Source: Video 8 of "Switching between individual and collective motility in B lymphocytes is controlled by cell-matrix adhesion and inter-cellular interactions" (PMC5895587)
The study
The authors film human B lymphocytes (the JY line, EBV-transformed, and primary blood B cells) on collagen IV or fibronectin, and test how matrix, cell-cell contact and actin regulation affect movement of single cells and clusters.

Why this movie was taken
It belongs to the chemotaxis tests with actin-pathway inhibitors. JY cells on collagen IV in a chemotaxis chamber are exposed to a 0-500 ng/ml CCL19 gradient, with Y27632 (blocks ROCK1-dependent actomyosin contractility), CK869 (blocks Arp2/3-dependent actin branching) or DMSO control. The text cites this video for Y27632; whether other conditions are included, and in what order, is unsure, as no label says. Bright-field images (grey) carry a computed overlay, not fluorescence: red, individual cells; green, clusters of 2-5 cells; blue, clusters of 6 or more. Methods state one image per 30 s, 5x objective; no clock is printed. Scale bar 50 pixels. The direction of the CCL19 source is not marked.

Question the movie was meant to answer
How do single cells and clusters of different sizes move in a chemokine gradient under these treatments?

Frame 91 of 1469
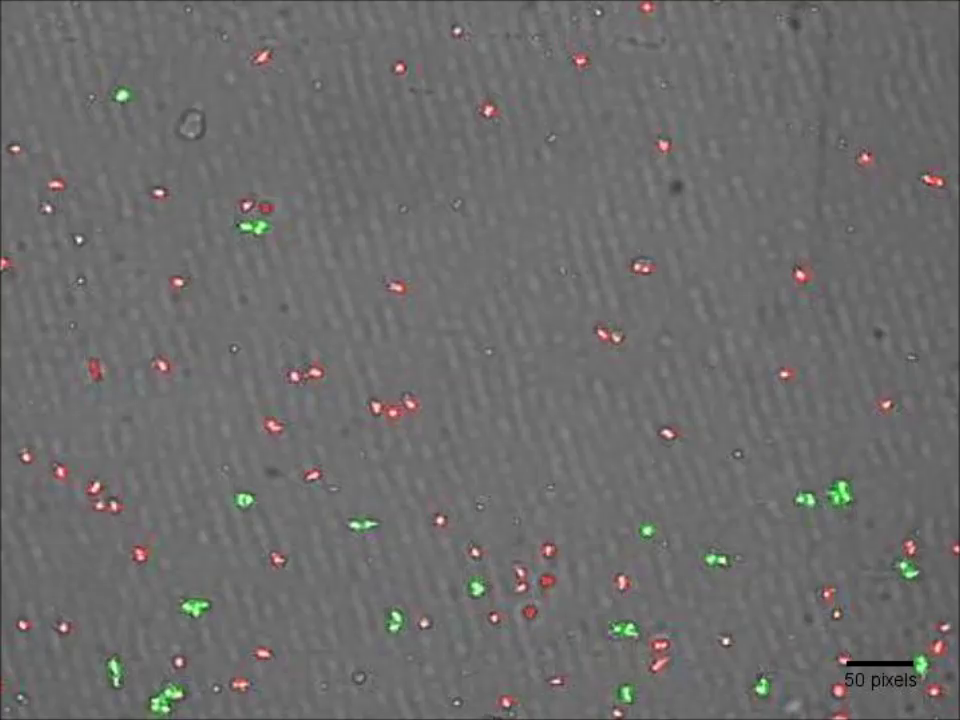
These are human JY B lymphoblasts on collagen IV, cells that crawl individually and also stick to one another. In lymphocytes generally, CCL19 binds CCR7, whose Gi signalling polarises the cell: Arp2/3-branched actin pushes the front out, while ROCK-driven myosin II squeezes the rear forward and helps release it. Integrins provide grip on matrix, and in EBV-transformed B cells LFA-1 binding to ICAM-1 commonly holds neighbours together. A cluster must therefore coordinate several motors through its contacts, and blocking contractility or branching tests which of these single cells and groups need to follow the gradient. The opening title card identifies this segment as untreated JY cells, recorded for 12 h, with CCL19 rising from the lower to the upper edge of the field, so these cells are the baseline for the inhibitor segments.

At the opening of the recording the population is mostly dispersed. Single cells predominate, about eighteen groups are classed as 2-5 cells, and none as six or more. Cells and clusters are densest toward the low-CCL19 edge, probably where they were loaded or enter, so movement up the gradient can be read against this start. Some cells are elongated, perhaps polarised, while others are round; a still frame cannot show whether they are migrating. Cluster classes are approximate, since some touching pairs are still scored as singles and some compact, single-looking bodies as clusters.

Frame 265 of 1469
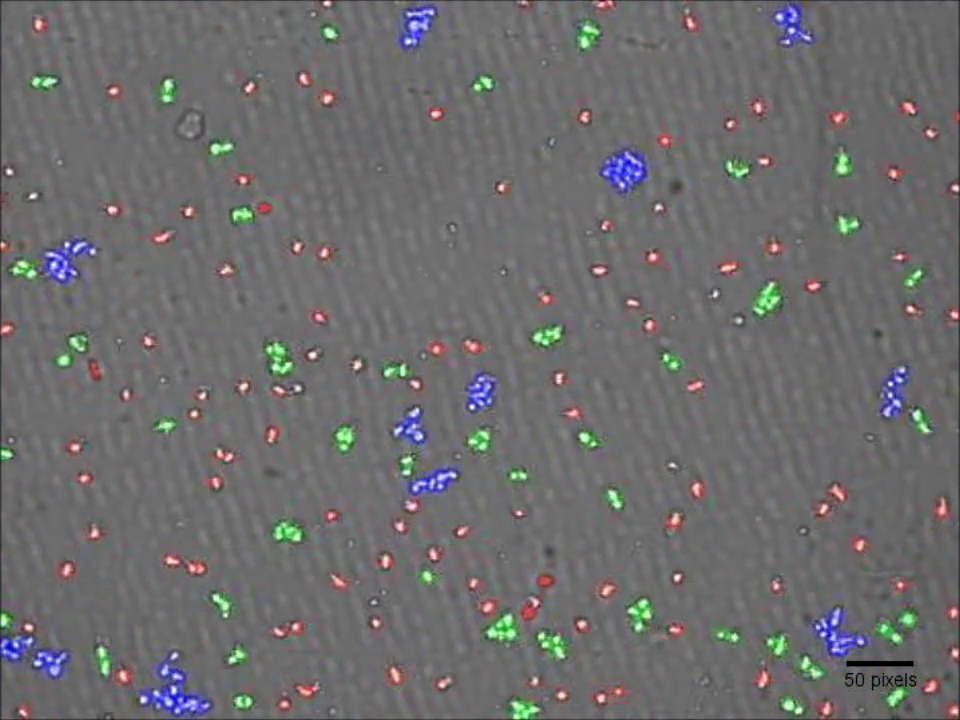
The untreated B cells are moving up the CCL19 gradient and the field is filling: singles rise from about 56 to 100, groups of 2-5 from 18 to 45, and about eleven clusters of six or more are now present where there were none. An early large cluster already appears near the low-CCL19 edge soon after the start, and steady accumulation follows in the second half. If the recording spans the 12 h on its card, this interval is about 5 h, so division could add a few cells, but most of the increase must come from cells crawling in, or less likely settling late.

The movement is directed, not just random. Over steps of about 5 min, singles shift on average toward CCL19 by roughly three cell diameters per hour, with groups of 2-5 at least as fast, and there is less net sideways movement. The sparse side is the CCL19 side, and it fills accordingly.

Large clusters probably grow as moving cells collide and adhere, but some may arrive already assembled. Some are compact and others are chains, suggesting that neighbours can rearrange while staying attached.

A few dark round bodies scored as singles have not moved, so they are probably debris or dead cells. They also show that the cells' displacement is not stage drift.

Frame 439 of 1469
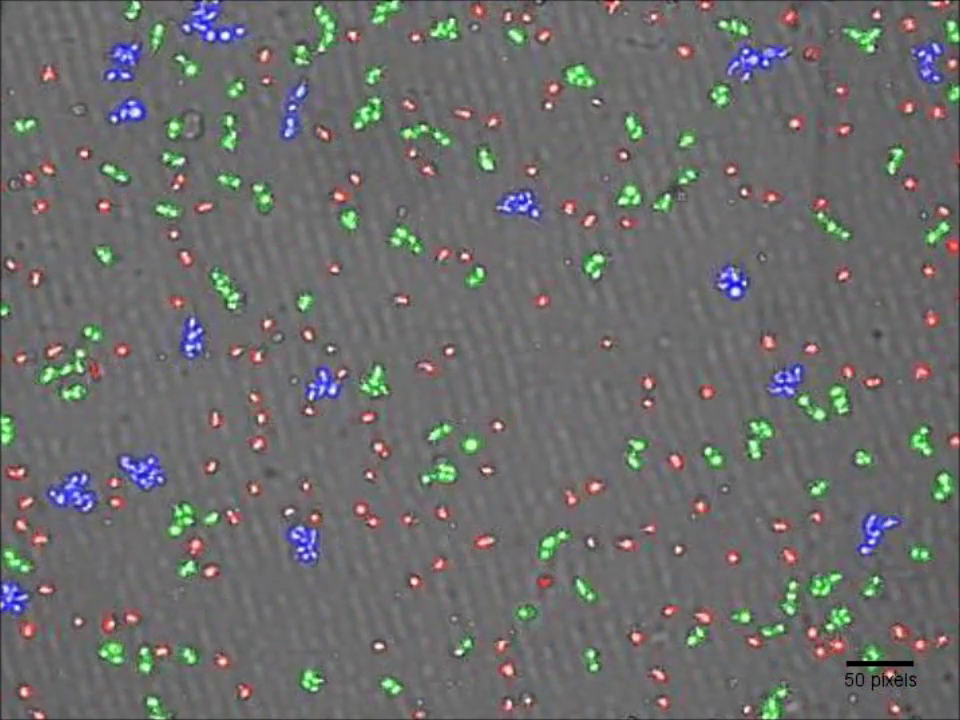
The untreated B cells keep streaming up the CCL19 gradient, and groups of every size take part. Singles rise from about 95 to 145 and groups of 2-5 from about 50 to 83, while clusters of six or more hover near ten for most of the interval and climb to about sixteen only late. Large clusters therefore lag behind the growing traffic; cells probably join and leave through weak, reversible contacts, and whole clusters also cross the field and leave. At about 1.8 min per frame this is again about 5 h, so division may contribute a little, but entry must supply most of the rise.

Size matters for guidance. Averaged over short steps, clusters and small groups shift toward CCL19 about one and a half times as fast as singles do, although all three drift the same way. Singles may turn more often, while neighbours held together could average out one another's errors; this is a guess, since no signalling is imaged.

Early on, one compact cluster advances several diameters toward the CCL19 edge while staying together, which fits collective movement with adhesion holding neighbours as the group crawls.

At least two inert bodies stay put as living cells pass, so the drift belongs to the cells.

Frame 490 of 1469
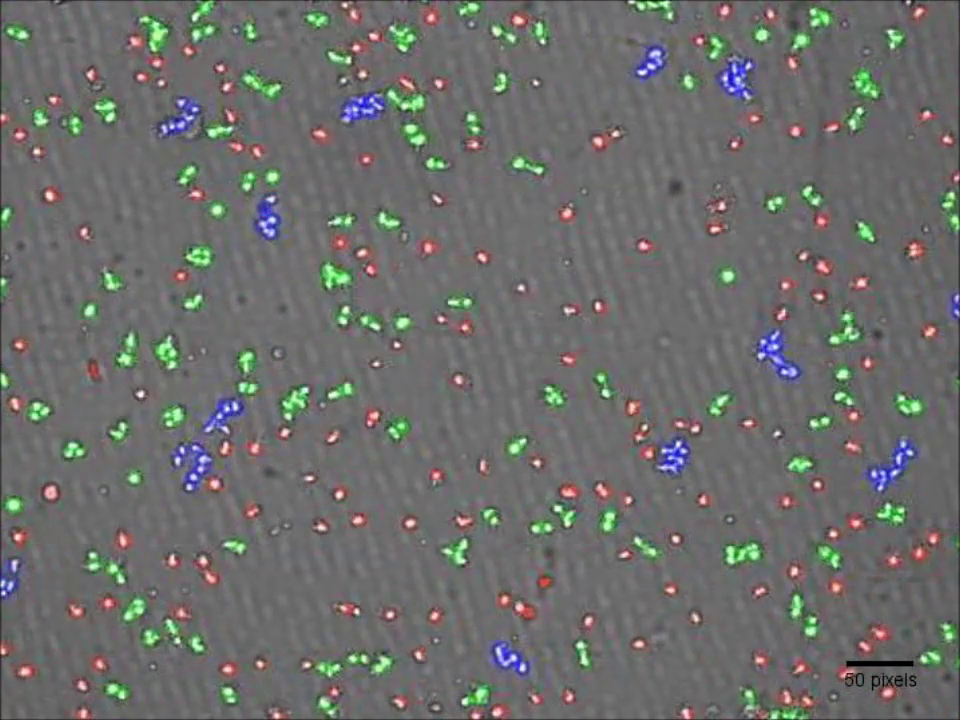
The untreated B cells now seem to be exchanging partners more than accumulating: over about 1.5 h singles stay near 150, groups of 2-5 edge up, and clusters of six or more fluctuate between about eleven and eighteen without a trend. Along one side, a cluster gains a projecting arm and is then smaller minutes later. Nearby, two large clusters give way to one long aggregate, and then to two smaller ones. Fusion and splitting would explain this, with crawling cells probably pulling against reversible contacts, but the minutes between views leave identities uncertain.

Clusters still travel as groups. On average those of six or more keep the up-gradient pace of the previous hours, whereas singles slow to about half theirs, so the difference between single cells and clusters widens. Crowding, a flatter gradient late in the recording, or receptor desensitisation could slow the singles; clusters seem less affected.

One stationary round body was first scored as a 2-5 cell cluster and later as a single, so small count changes should not be over-read.

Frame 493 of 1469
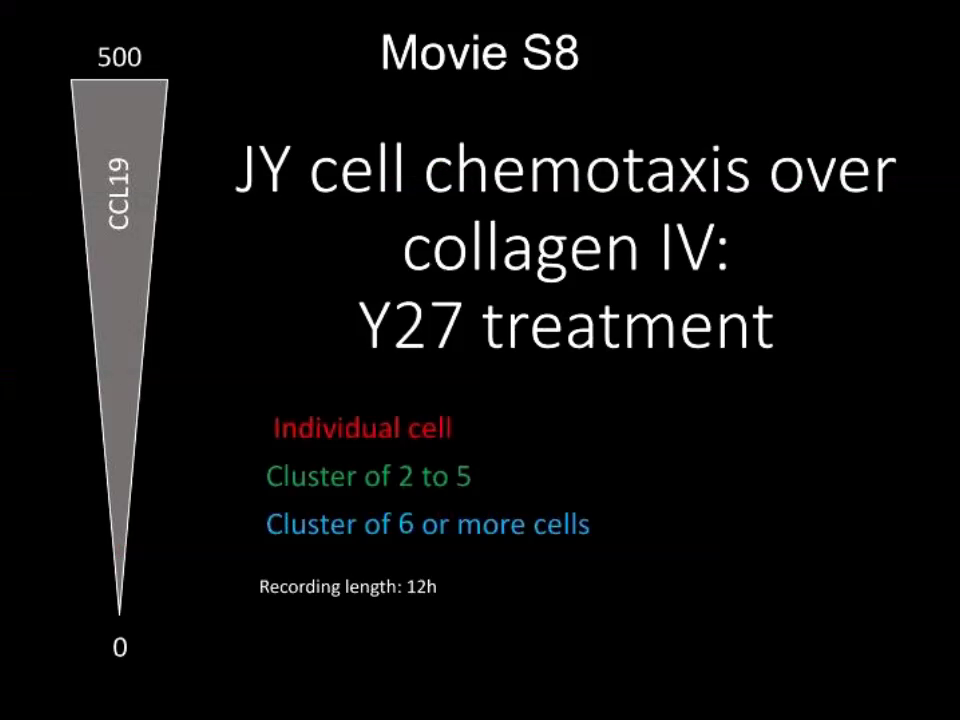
No B-cell behaviour can be read here: a title card ends the untreated segment and introduces JY cells on collagen IV with Y27632, under the same 0-500 CCL19 gradient rising toward the upper edge and the same stated 12 h. With ROCK blocked, cells would be expected to lose actomyosin contraction and rear retraction, while Arp2/3 could still drive protrusion. In T cells on ICAM-1, Y27632 often stretches the rear into a long attached tail that eventually retracts (PMC2808253), so the next segment can test whether singles and clusters differ in their need for contractility.

The untreated cells set the comparison: singles and clusters both drifted up the gradient, clusters faster. Yet their last view shows large clusters spread through the field, with no clear pile-up at the source, as expected if groups keep moving through and leaving rather than stopping at high CCL19.

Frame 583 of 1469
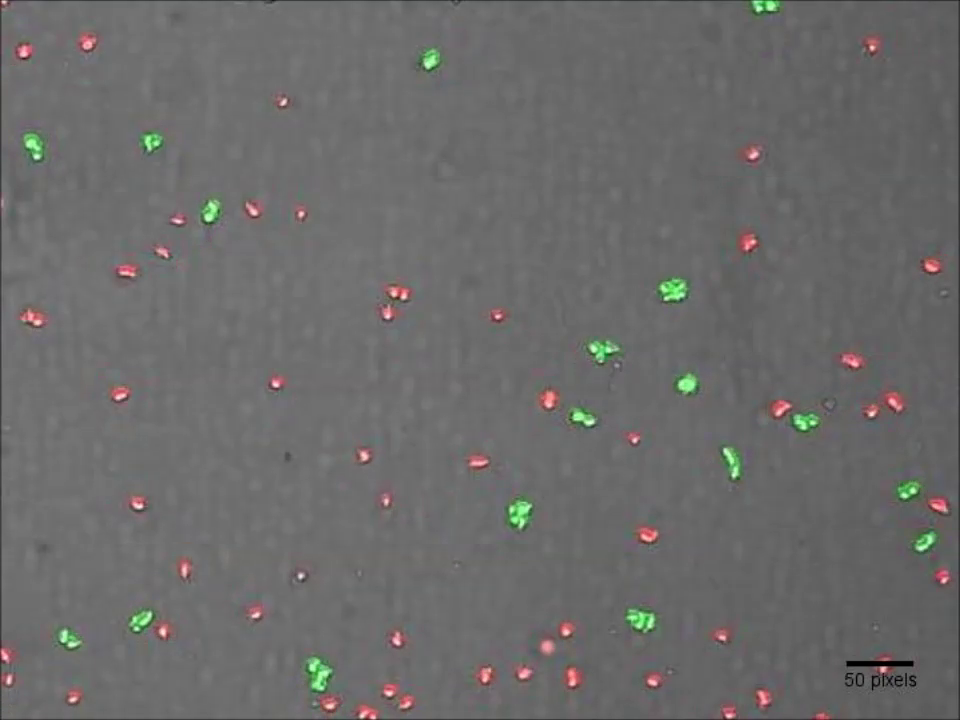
These JY cells are now under Y27632, at the opening of their recording, and they are mostly dispersed: more than fifty objects are scored as singles, about eighteen as groups of 2-5, and none as six or more. The untreated segment opened with almost the same numbers, so the two can be compared fairly from here, and the absence of large clusters cannot be blamed on ROCK inhibition. Small groups show that cells can remain attached with ROCK blocked, although these contacts may predate the drug.

Singles are most crowded along the low-CCL19 edge, probably where they were loaded or entered, so this is a baseline against which up-gradient movement can be measured. Many cells are round or short ovals, and none shows the long trailing tail that might appear when rear retraction fails. That could mean the cells have barely moved, that JY cells retract by other means, or that thin tails are unresolved at 5x. With only one view, speed and direction remain unknown.

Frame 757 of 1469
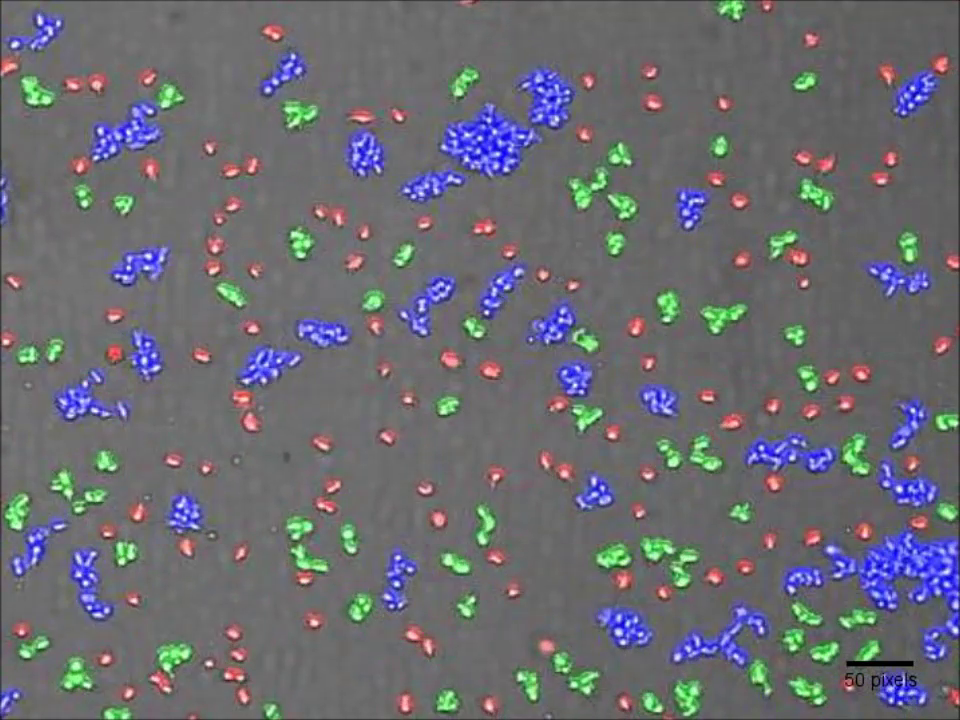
With ROCK blocked, the B cells still migrate together up the CCL19 gradient. One very large cluster, distinctive enough to follow, enters from the low-CCL19 edge and crosses most of the field. It climbs about five of its own diameters in roughly 3 h, shedding smaller groups on the way, then slows to about a third of that pace near the CCL19 side, while inert bodies stay fixed, so this is not drift. Its ragged arms and changing outline suggest that cells pull and rearrange while enough contacts hold. Arp2/3-driven protrusion may supply the push, with residual myosin activity possible. The slowing could reflect CCR7 desensitisation, a shallower local gradient, or drag from contacts.

Group size now separates the cells more sharply than in the untreated segment: clusters and small groups drift up-gradient on average at least four times as fast as singles. Contractility may matter more for steering lone cells than for groups, though crowding could contribute.

Singles and small groups fill the field, and about thirty clusters of six or more are now present, including a new large aggregate near the low-CCL19 edge, probably formed by clusters merging.

One single stretches for nearly half an hour between thin threads at both ends, scarcely advancing while neighbours pass. This fits failed detachment, but most cells show no such threads, so the defect looks mild or transient.

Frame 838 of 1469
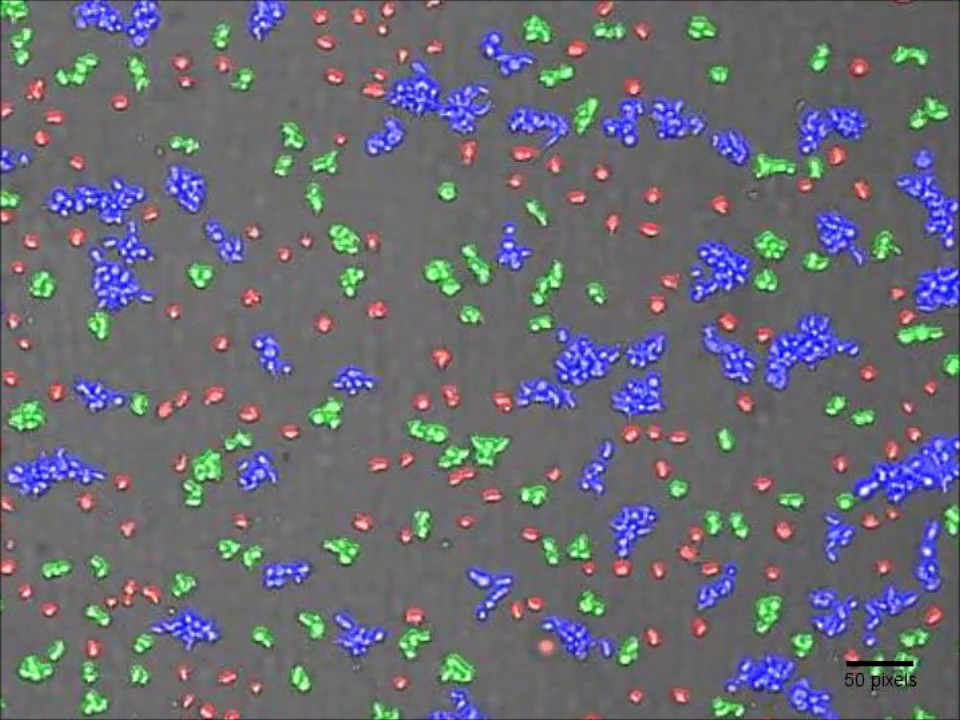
With ROCK still inhibited, the B cells keep moving up the CCL19 gradient as groups. The giant cluster followed earlier starts moving again, stretches along the gradient with a chain of cells behind it, and leaves through the CCL19 edge. Its slowing was therefore not an arrest, which weakens my suggestion of lasting CCR7 desensitisation.

The second aggregate also advances up-gradient, rounding from a ragged mass into a compact body. It then can no longer be identified; elongated and medium-sized clusters occupy its area, so it probably split or rearranged, though some may be new arrivals. Rounding suggests that adhesion, perhaps with residual myosin, can pack cells without full ROCK activity, while directed protrusion probably supplies the pull.

Clusters of six or more rise by roughly a third, but none now matches the former giants, and singles remain plentiful. This favours continual exchange and throughput over steady coalescence. An inert round body stays fixed throughout, ruling out drift.

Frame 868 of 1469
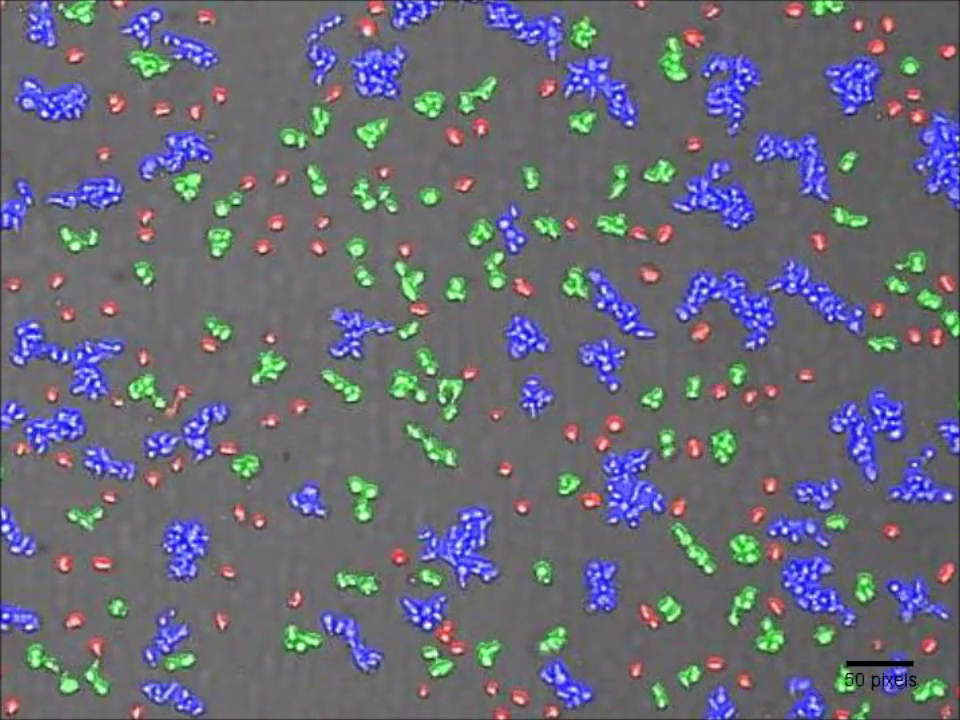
The B-cell clusters are remodelling as they climb the CCL19 gradient, and they are also becoming more numerous. Over about 54 min, clusters of six or more rise from about forty to just under fifty, groups of 2-5 change little, and singles fall modestly. Recruitment of singles into groups would fit, but traffic through the field could do the same. Two large clusters that can be followed tentatively shift one or two diameters up-gradient, changing from compact to ragged or triangular outlines on the way. A third stretches along the gradient, then gives way to two smaller clusters one behind the other, the leading one nearer CCL19. This looks like a split.

Cells at the front probably pull faster than contacts can transmit force to those behind, so the group lengthens and its weakest contacts fail. With ROCK inhibited, reduced cortical tension may make clusters easier to stretch. However, the untreated segment showed similar apparent splitting, so this need not be a drug effect. Chains near the end suggest that separated groups can reattach. Clusters thus appear to be temporary groups whose members exchange while the traffic stays biased toward CCL19.

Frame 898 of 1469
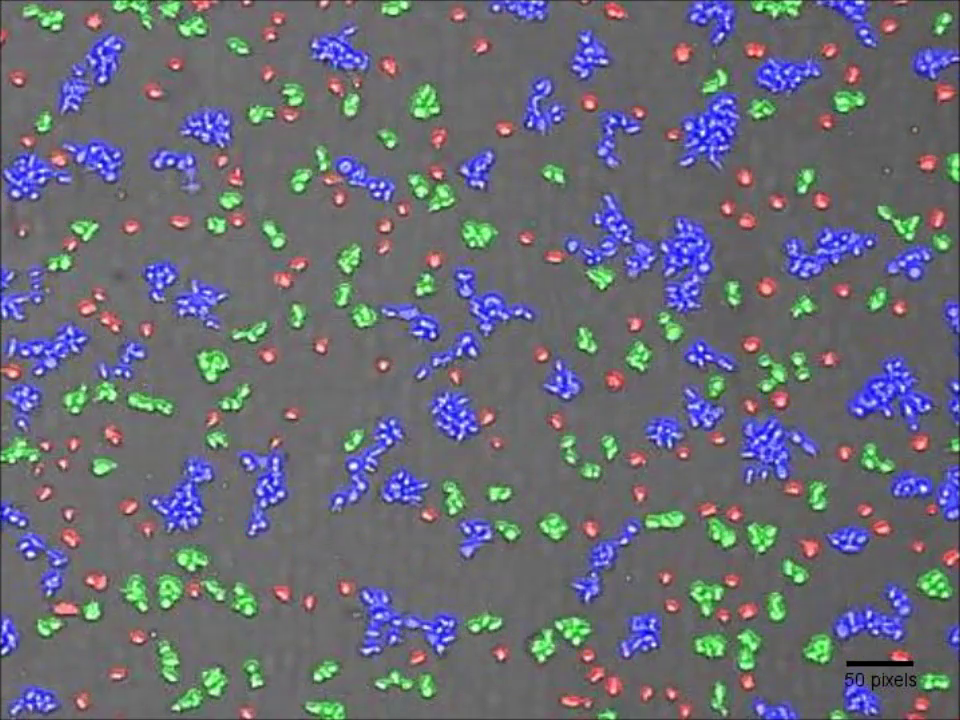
With ROCK still inhibited, large B-cell clusters can pull themselves compact as well as stretch, and they merge when one catches another. Toward the high-CCL19 side, a straggling cluster quickly rounds up, then advances steadily by about one diameter. Behind it, an arch-shaped chain probably gathers into a dense mass, then nearly stalls. A smaller cluster climbs up-gradient from behind and ends up touching it. Unequal speeds along the same heading therefore seem enough to cause fusion.

A neighbouring chain shortens, breaks into several groups, and at the end some appear rejoined, which supports reversible contacts. Large clusters rise only slightly, to the mid-fifties, and the other classes stay similar, so joining and splitting, plus traffic through the field, come close to balance.

Compaction weakens my suggestion that reduced cortical tension mainly makes clusters easier to stretch. Neighbours probably gather by crawling over one another and enlarging adhesive contacts, helped by residual myosin. Although individual singles cannot be followed in this crowd, average displacement over short steps shows almost no net up-gradient movement for singles and a clear one for large clusters, so belonging to a group still goes with better guidance.

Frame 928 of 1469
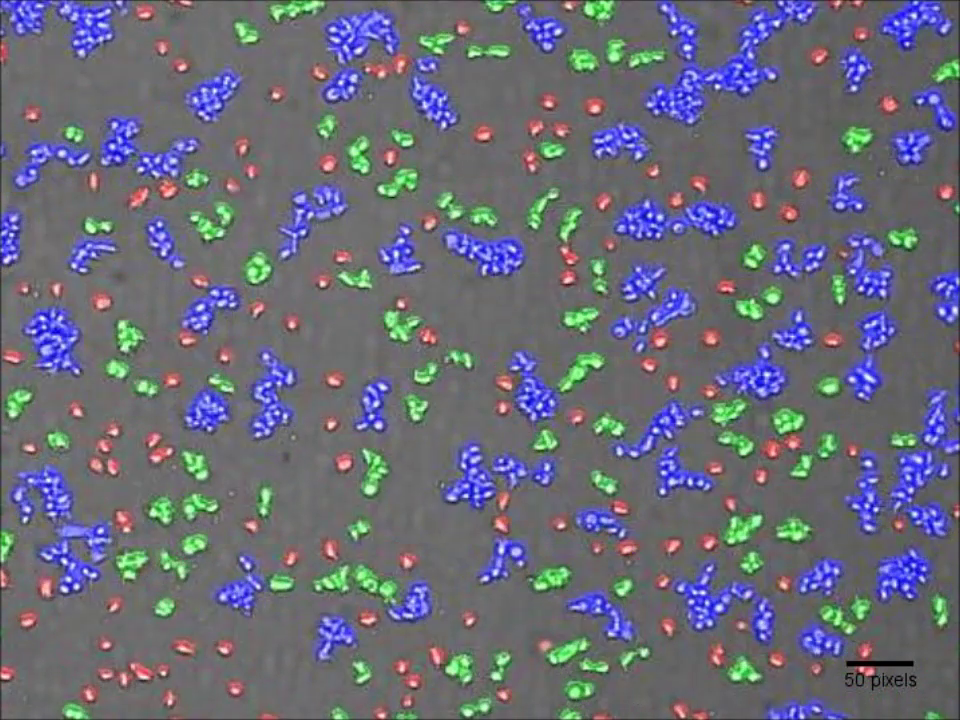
With ROCK still inhibited, individual B-cell clusters repeatedly gather, stretch and come apart while edging toward CCL19, so the large class stays near fifty. Toward the low-CCL19 side, one large ragged cluster makes about one diameter of up-gradient progress, mostly mid-interval while straggling. It then rounds up and nearly stalls. Perhaps loose cells with free margins grip collagen IV and pull, whereas packed cells spend their grip on each other. The earlier cluster that rounded up before advancing shows that compactness does not always stop movement.

Just up-gradient, an open arc of cells closes into a dense body within minutes, then trails a tail down-gradient and appears to split. Farther toward the side, a long hooked chain seems to give way to shorter groups, some still joined by thin bridges. Identities are tentative, but contacts probably form and fail within minutes. Quick packing suggests that crawling and adhesion, perhaps with residual myosin, suffice for cohesion without full ROCK activity.

